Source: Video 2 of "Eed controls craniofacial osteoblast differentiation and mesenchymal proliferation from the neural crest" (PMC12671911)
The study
The authors use Sox10-Cre to delete Eed, a core subunit of the histone methyltransferase complex PRC2, in migratory neural crest cells and their descendants in mouse embryos, and ask what Eed does in development after the neural crest has been induced.

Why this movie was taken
Neural crest cells also contribute to the heart, so fetal hearts were examined by echocardiography. This is a B-mode (grey-scale) ultrasound movie of one E16.5 Sox10-Cre; Eed Fl/Fl heart (conditional knockout); a companion movie shows a Sox10-Cre; Eed Fl/WT control. The mother was under isoflurane, with the uterus surgically exposed. Vevo 2100 system, 40 MHz; series label "MTNT". There are no stains or fluorescent markers; brightness is echo strength. Single panel, transversal view at medium level: right ventricle up, left ventricle down, with the external walls and interventricular septum in view. Depth scale at right, 4.8 to 8.8 mm. A green line labelled BPM and a frame counter (1 to 58) lie below; no elapsed time is printed and the frame interval is not stated.

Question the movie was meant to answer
What do the ventricles of an embryo lacking Eed in the neural crest lineage look like, and how do they move over time?

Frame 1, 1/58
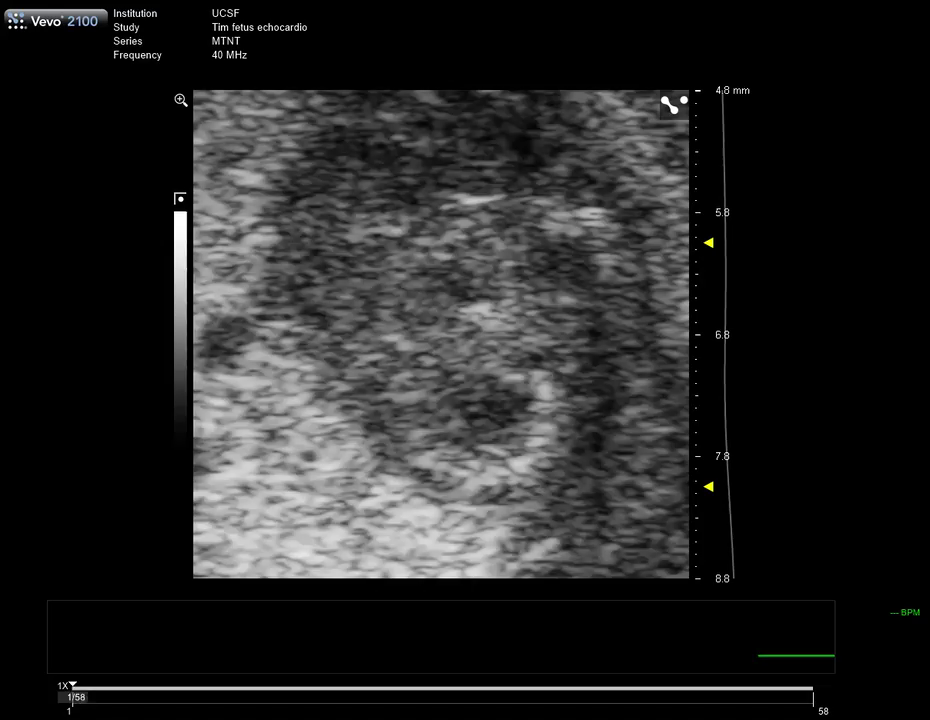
The ventricles of this E16.5 heart are caught at one unidentified point in the beat, with the right ventricle nearer the probe and the left deeper, separated by the septum. In a normal fetus of this age septation is complete, and the two ventricles contract nearly together and pump in parallel: blood bypasses the lungs through the foramen ovale and ductus arteriosus, so the right ventricle also works against systemic pressure. Each beat should thicken the walls and narrow both cavities.

Here PRC2 lacks Eed only in the Sox10-Cre lineage, which should cost those cells H3K27 methylation and the silencing of developmental genes. Neural crest mainly builds the outflow septum, great-artery smooth muscle and cardiac ganglia, but it is not absent from ventricular muscle: Wnt1-Cre tracing puts it at about 17% of the trabeculated myocardium near the base of both ventricles, and none at the apex (PMC6721792). A ventricular defect could therefore reflect altered load, signalling or innervation, or changes in crest-derived cells within the wall.

The left ventricle holds a small echo-poor region, probably its lumen, bounded by a strongly reflecting curved outer wall. The right ventricle's lumen is harder to separate from muscle, partly because fetal blood itself scatters at 40 MHz, so wall thickness is uncertain. One frame cannot reveal contractility, and the flat trace gives no cardiac timing.

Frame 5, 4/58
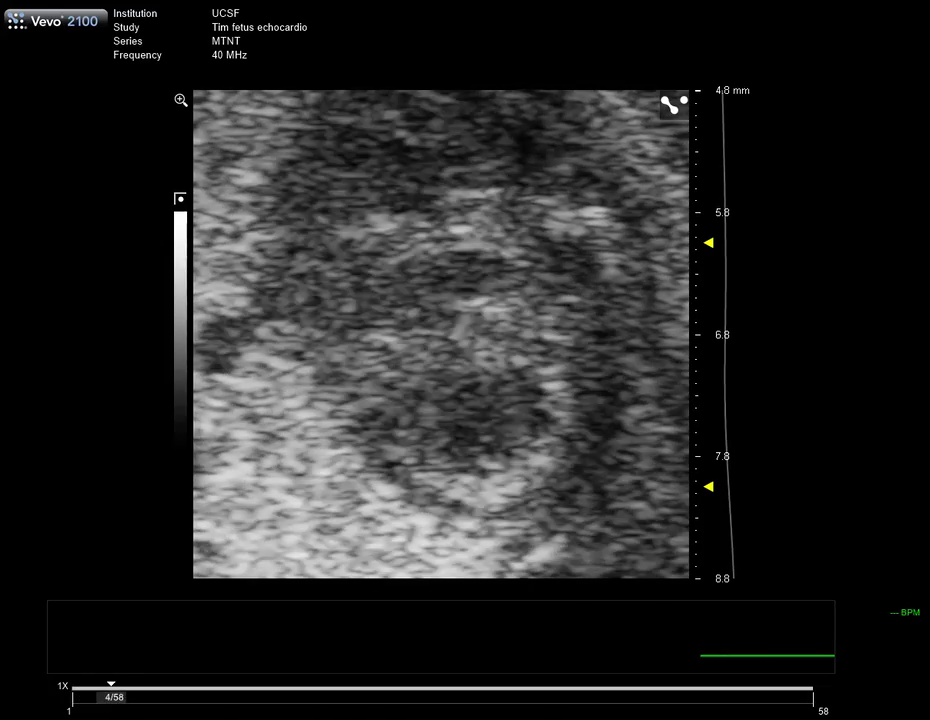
The ventricles are probably relaxing and filling, which places the opening frame near end-systole. The left ventricle's echo-poor lumen is small at first, then broadens and deepens over successive frames, while its far wall moves outward, away from the septum. An echo-poor band also becomes clearer between the right ventricular outer wall and the septum, so both chambers seem to expand together. The septal echoes shift much less, so left ventricular enlargement comes mainly from the free wall.

Underneath, the cardiomyocytes are presumably returning calcium to the sarcoplasmic reticulum and exporting it, releasing cross-bridges so that atrial blood can enter. In other fetal hearts, stiff ventricles rely heavily on atrial contraction for filling, but the atria are not in view here.

This mutant ventricular muscle therefore appears able to change shape, though whether it does so normally needs the control. Heart movement through the scan plane could contribute, and without a frame interval no filling rate can be given.

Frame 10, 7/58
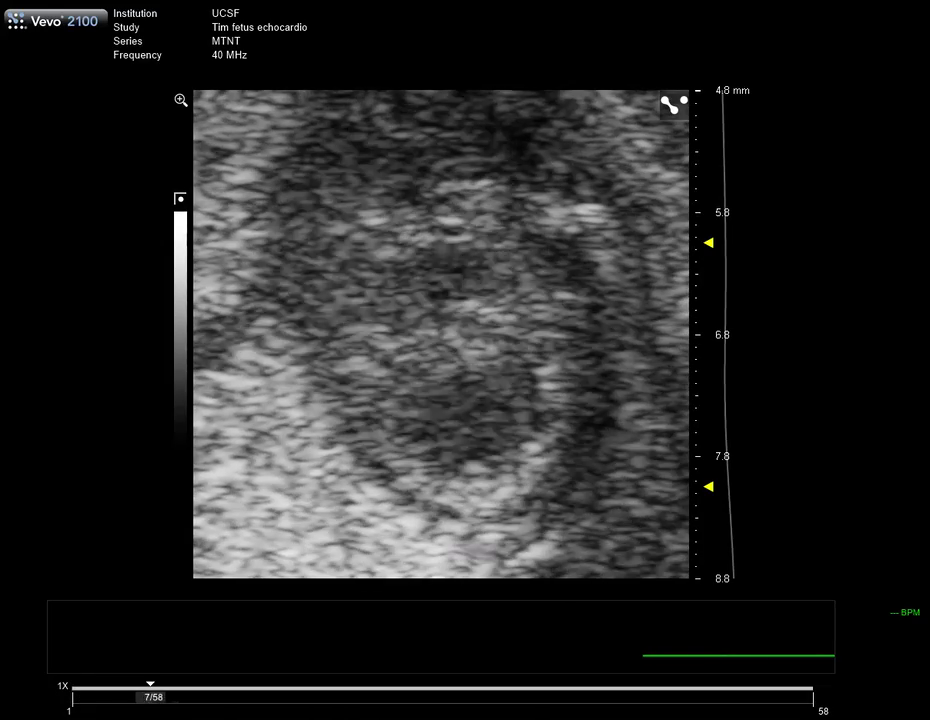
Both ventricles stay expanded, and the relaxation seen earlier has slowed to a near-pause. The left ventricle keeps its broad echo-poor lumen, and its far wall creeps outward by no more than about 0.04 mm, against about 0.2 mm in the previous interval. The right ventricular outer wall lies marginally farther from the septum, so that chamber may still be gaining a little volume. The lateral wall drifts slightly inward, but tissue outside the heart shifts with it, so this is movement of the whole field and not muscle shortening.

At such a pause, atrial and ventricular pressures have nearly equalised and cytosolic calcium is presumably low. Further stretch would then be limited by titin and the matrix within the wall; in other work, fetal cardiomyocytes carry mainly long, compliant titin isoforms. A final atrial push could still add blood, so this may be mid-diastole and not its end, but neither atria nor valves are visible.

The left lumen looks less uniformly echo-poor, with blurrier edges. Moving blood could cause this, as could trabeculae entering the plane, so it is not evidence of wall thickening.

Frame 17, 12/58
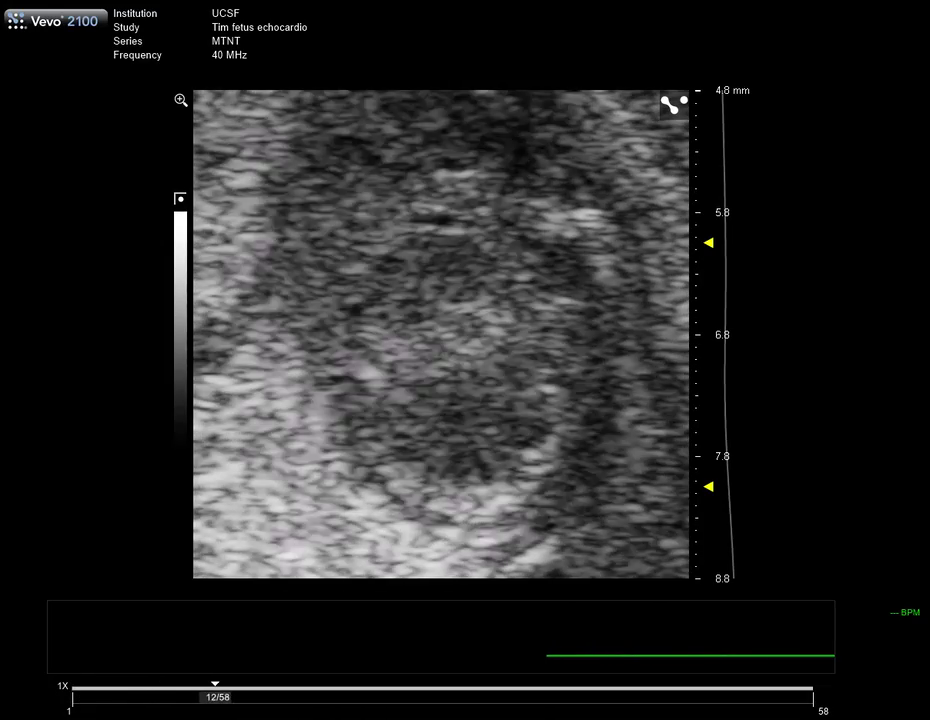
Both ventricles probably receive a late push of blood, after holding nearly still for most of this interval. Their outlines barely change until the last step. The right ventricular outer wall then moves about 0.12 mm farther from the septum, roughly as far as it travelled during the whole of early filling, and the echo-poor space beneath it widens. The left lumen extends sideways and its far wall moves out by only about 0.03 mm. The septum stays nearly in place.

A pause followed by brisk expansion suggests diastasis and then atrial contraction. The atria are out of view, so this is inferred from ventricular motion alone. It would fit normal fetal mice, in which Doppler shows the atrial filling wave to be faster than the early one on both sides (E/A about 0.44 at E17.5; PMC3951091). If correct, the relaxed myocardium still had room to stretch, more so on the right; longer sarcomeres would then strengthen the next contraction through the Frank-Starling response.

The tissue around the heart does not move in this way, so simple drift is not the cause, though tilt through the plane remains possible. No contraction is visible yet, so pump function in this mutant remains unjudged.

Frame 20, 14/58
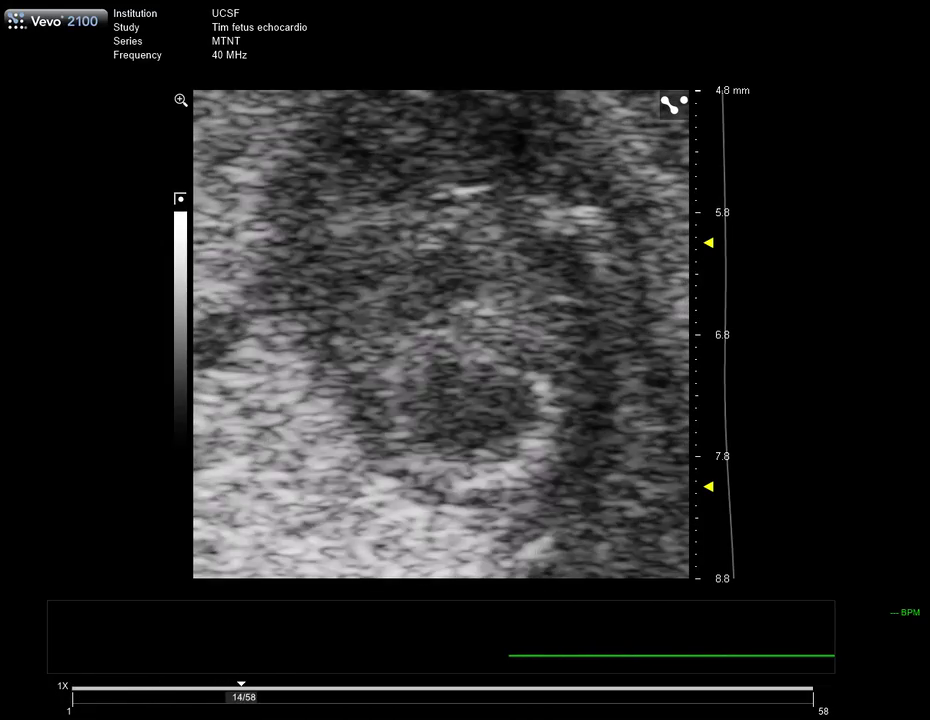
Both ventricles are now contracting, the first clear systole in this record. The left lumen narrows from several sides within two frames: its far wall moves toward the septum, and the side opposite the bright lateral wall closes in most. A grey rim, probably thickening muscle with compacted trabeculae, appears around the smaller echo-poor core. The right ventricular outer wall moves toward the septum, mostly in the second step, and the space beneath it becomes less distinct. Because the two outer walls approach each other, simple drift of the heart cannot explain the change, though tilting through the plane may contribute.

Underneath, depolarisation has presumably opened L-type calcium channels; calcium released from the sarcoplasmic reticulum then adds to this influx and drives cross-bridge cycling. The contraction directly after the late expansion supports atrial filling at 12/58. Mutant ventricular muscle can therefore shorten in a roughly coordinated way, but ejection cannot be measured without valves, and normal strength requires the control.

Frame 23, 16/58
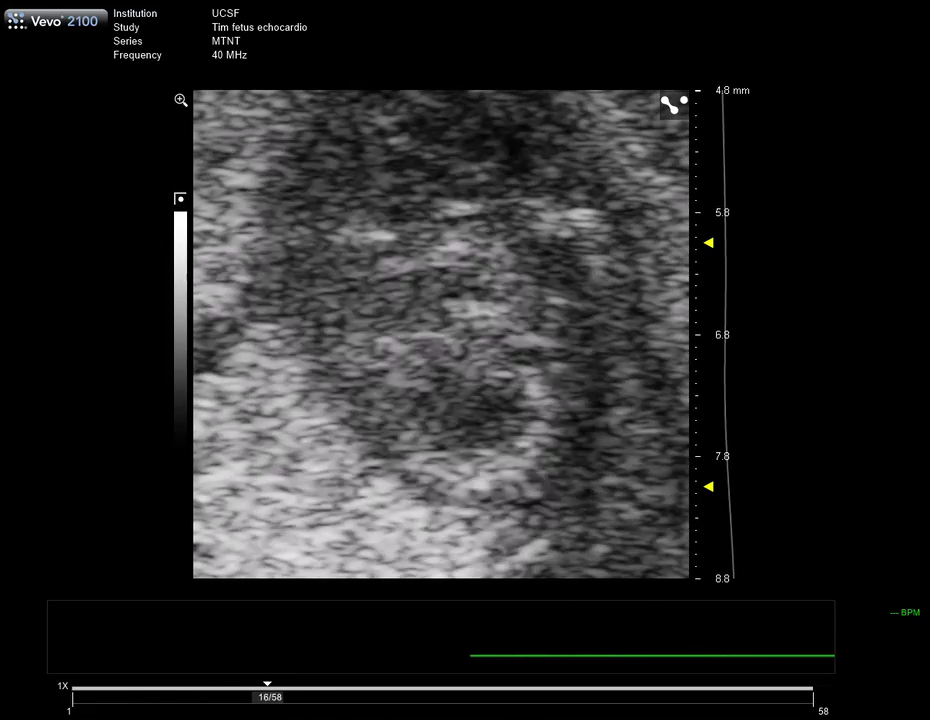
The ventricles complete their contraction, and the left is already starting to relax while the right holds at its inward limit. The left lumen shrinks further to a small echo-poor core, then widens again away from the bright lateral wall, though it stays shallow and its far wall hardly moves back. The right ventricular outer wall approaches the septum mainly in the first step and then nearly stops, while stronger echoes gather beneath it, consistent with thickening muscle and crowded trabeculae.

This offset could mean that the right ventricle finishes shortening slightly later. Equally, twisting muscle or tilt through the plane could reshape the left lumen, so one frame does not establish dyssynchrony. Underneath, SERCA and sodium-calcium exchange are presumably starting to clear calcium, though cross-bridges detach with a delay.

If the opening frame was near end-systole, one beat spans roughly 14 counted frames. A left lumen persists at its smallest, but that alone is not abnormal: its depth falls from about 0.87 to 0.56 mm, or some 36%, and normal fetal mouse ventricles shorten by about 30 to 40% (PMC3951091). Only one diameter in one plane is measured here.

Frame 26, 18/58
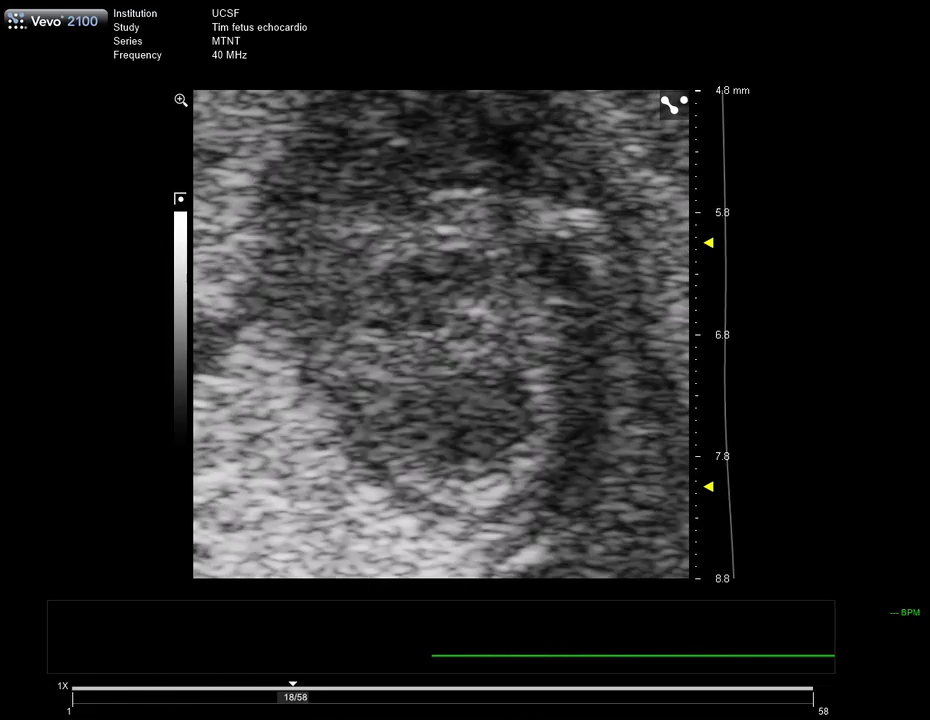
Both ventricles are now relaxing and refilling, so systole ended around 16/58. The right ventricle's outer wall springs away from the septum mainly in the first step, and an echo-poor space reopens beneath it. The left lumen first widens, then deepens as its far wall moves outward in the second step. The septum shifts little, and the outer walls separate, which drift of the whole heart would not produce.

The right ventricle's prompt reversal means any lag behind the left was brief, which weakens the case for dyssynchrony. As calcium falls and cross-bridges detach, elastic recoil of titin and matrix probably helps the walls expand while atrial blood enters. The left lumen looks greyer as it enlarges, probably from incoming blood or trabeculae in the plane.

This repeats the expansion near 4/58, supporting a beat of about 14 counted frames. Mutant muscle relaxes as well as contracts, but whether its relaxation is slowed needs the control and a frame interval.

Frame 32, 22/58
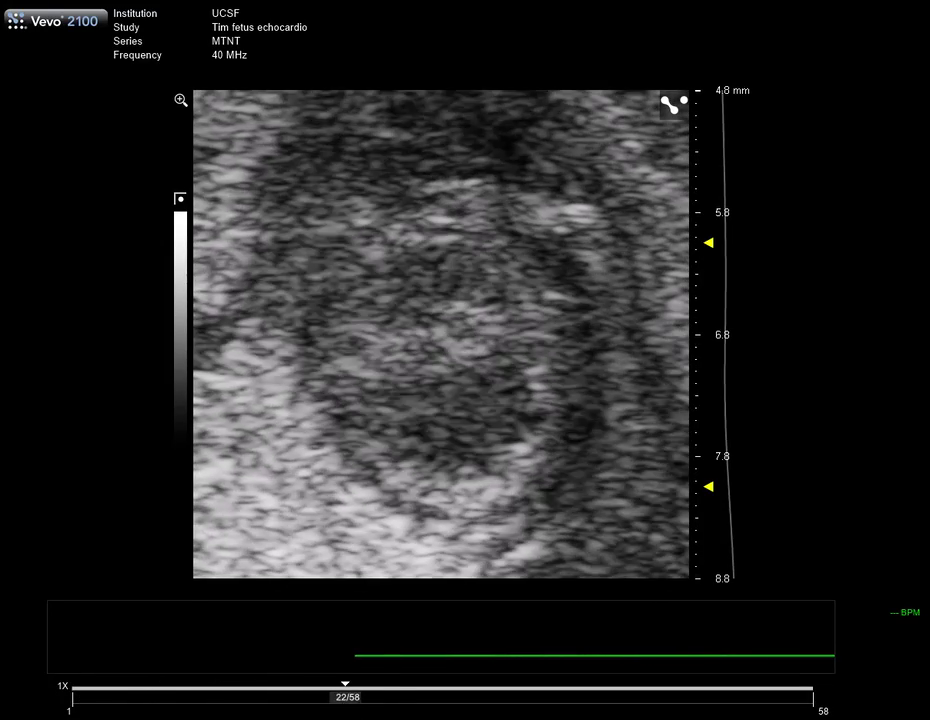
Both ventricles pass from rapid filling into a near-pause. The left lumen is already broad and its far wall gains only about 0.04 mm more depth, ending almost still. The right ventricle's echo-poor space begins as a small pocket, then spreads sideways into a band as its outer wall moves a similar small distance farther from the septum.

Early filling has probably used up most of the pressure difference between atria and ventricles, leaving the muscle passive at low calcium. Once the small shifts of the surrounding tissue are allowed for, neither the lateral nor the far wall moves inward, so there is no sign of early shortening. The slow spread of the right-sided band might reflect slower relaxation or inflow there, but trabeculae make its lumen hard to trace.

The same near-pause occurred around 7/58, so the roughly 14-frame cycle still holds. This mutant heart repeats its filling pattern from beat to beat; no atrial push is evident yet.

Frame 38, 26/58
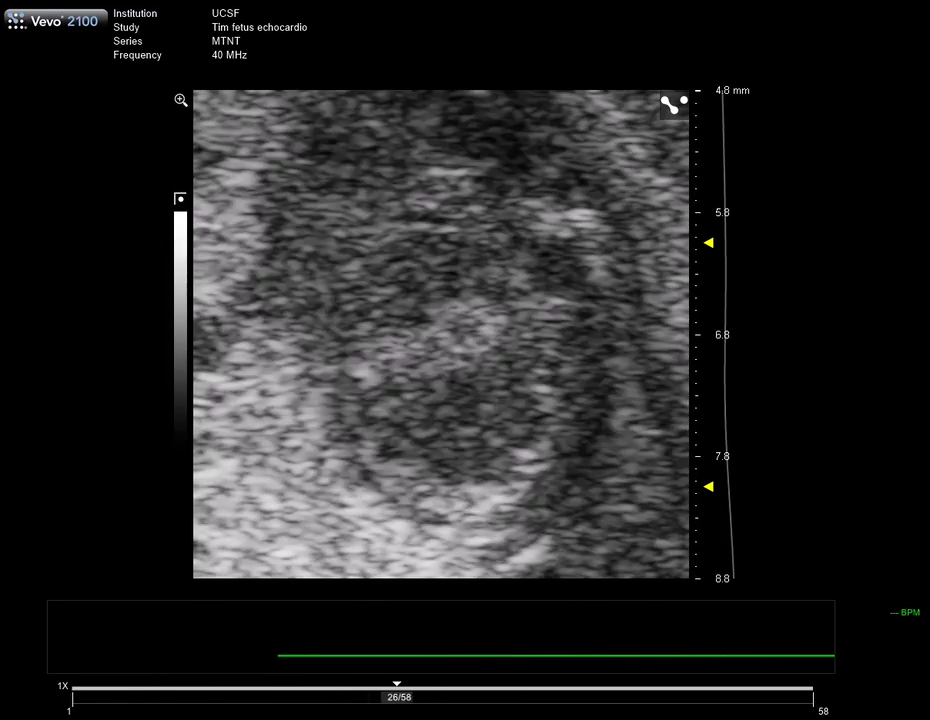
The ventricles probably receive a second atrial push, ending a pause that lasts most of this interval. Both outlines barely change until the final steps. The right ventricular outer wall then moves about 0.11 mm away from the septum, opening a broad echo-poor space. The left ventricle takes up the push less along its depth: its far wall gains only about 0.03 mm, while its bright lateral wall shifts outward by a similar amount. The septum stays near its previous depth but stands out as a clearer oblique band, probably because both cavities beside it are fuller, though tilt through the plane could also sharpen it.

The same late expansion came at 12/58, 14 counted frames earlier, and again mainly on the right. That match supports a regular rhythm, presumably set by the sinus node, and makes random drift a weaker explanation. Atrial contraction remains inferred, since no atrium is in view. The right free wall may be the more distensible, or the right atrium may deliver more of the late inflow; wall motion alone cannot separate these.

Even after the pause, the mutant ventricles still distend, so their walls are not rigid, but filling pressure is unknown.

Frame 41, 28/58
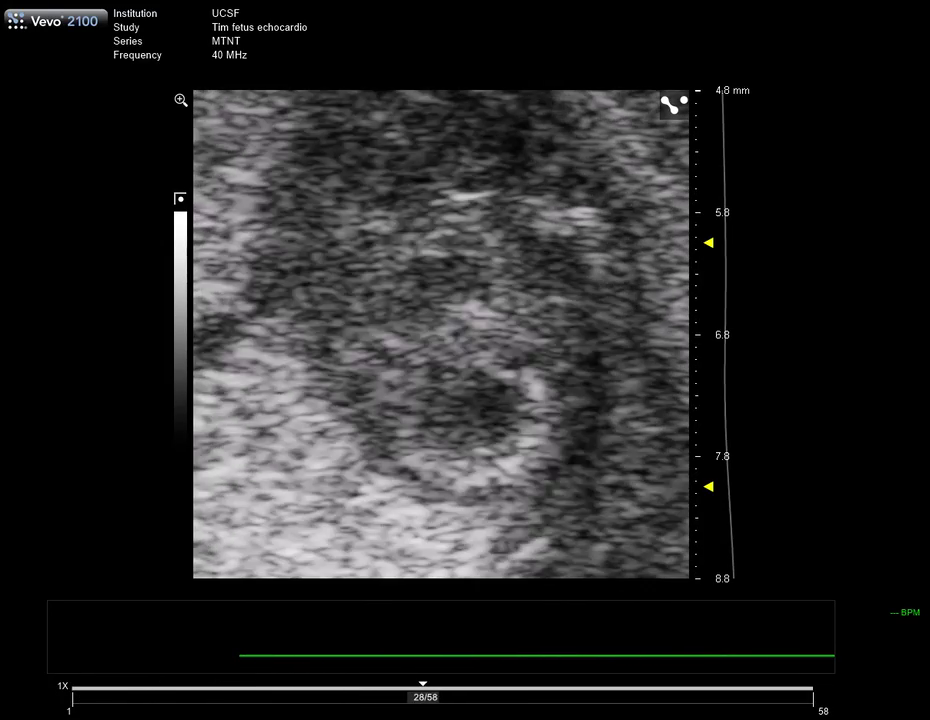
The ventricles are contracting again, right after the presumed atrial push and 14 counted frames after the previous systole began. The left lumen shrinks in both steps: its far wall rises toward the septum by about 0.27 mm, and the side opposite the bright lateral wall closes in, leaving a compact echo-poor core with a greyer rim. The right ventricular outer wall approaches the septum in both steps as well, and echoes fill the space beneath it, leaving a small, darker remnant. In the first step each wall covers about a third of its journey, so the two sides begin shortening together, as expected if conduction reaches both ventricles almost simultaneously. By the second step the left far wall has reached its limit while the right still has some way to go.

The bright lateral wall is not fixed: it moves inward by about 0.1 mm relative to the tissue around the heart, less than the opposite side. Left shortening is therefore circumferential but uneven, probably from twist, tethering or an oblique plane, though regionally weaker shortening cannot be excluded. The septum blurs as the cavities empty, so its thickening cannot be judged. This mutant muscle repeats its contraction, presumably through a fresh calcium transient.

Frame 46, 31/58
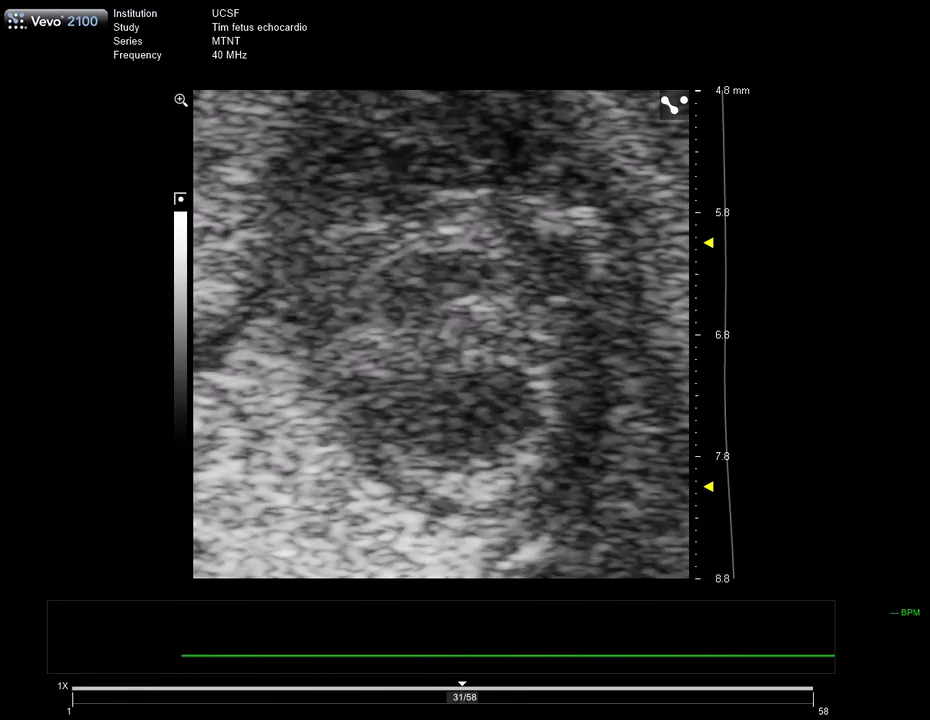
The ventricles finish this contraction, hold briefly, and then relax together. The left far wall is already at its inner limit, and its lumen shrinks only a little more, to its smallest core. The right outer wall moves about 0.07 mm further in the first step, so the right ventricle completes its shortening about one frame after the left, and echoes then crowd beneath it. In the last step both chambers open: an echo-poor pocket appears on the right under a curved line that is probably the inner face of the right wall, and the left lumen becomes broad, having gained more width than depth.

Because both sides started shortening together, a later right-sided finish would point to slower force development or a heavier load more than to late activation. It is only about one counted frame, and twist or tilt recurring with each beat could mimic it. No left-before-right relaxation is evident in this beat: at 30/58 both chambers are still almost fully contracted. Refilling is probably driven by recoil plus atrial pressure. Mutant relaxation repeats, but this movie alone cannot show whether its timing reflects Eed loss.

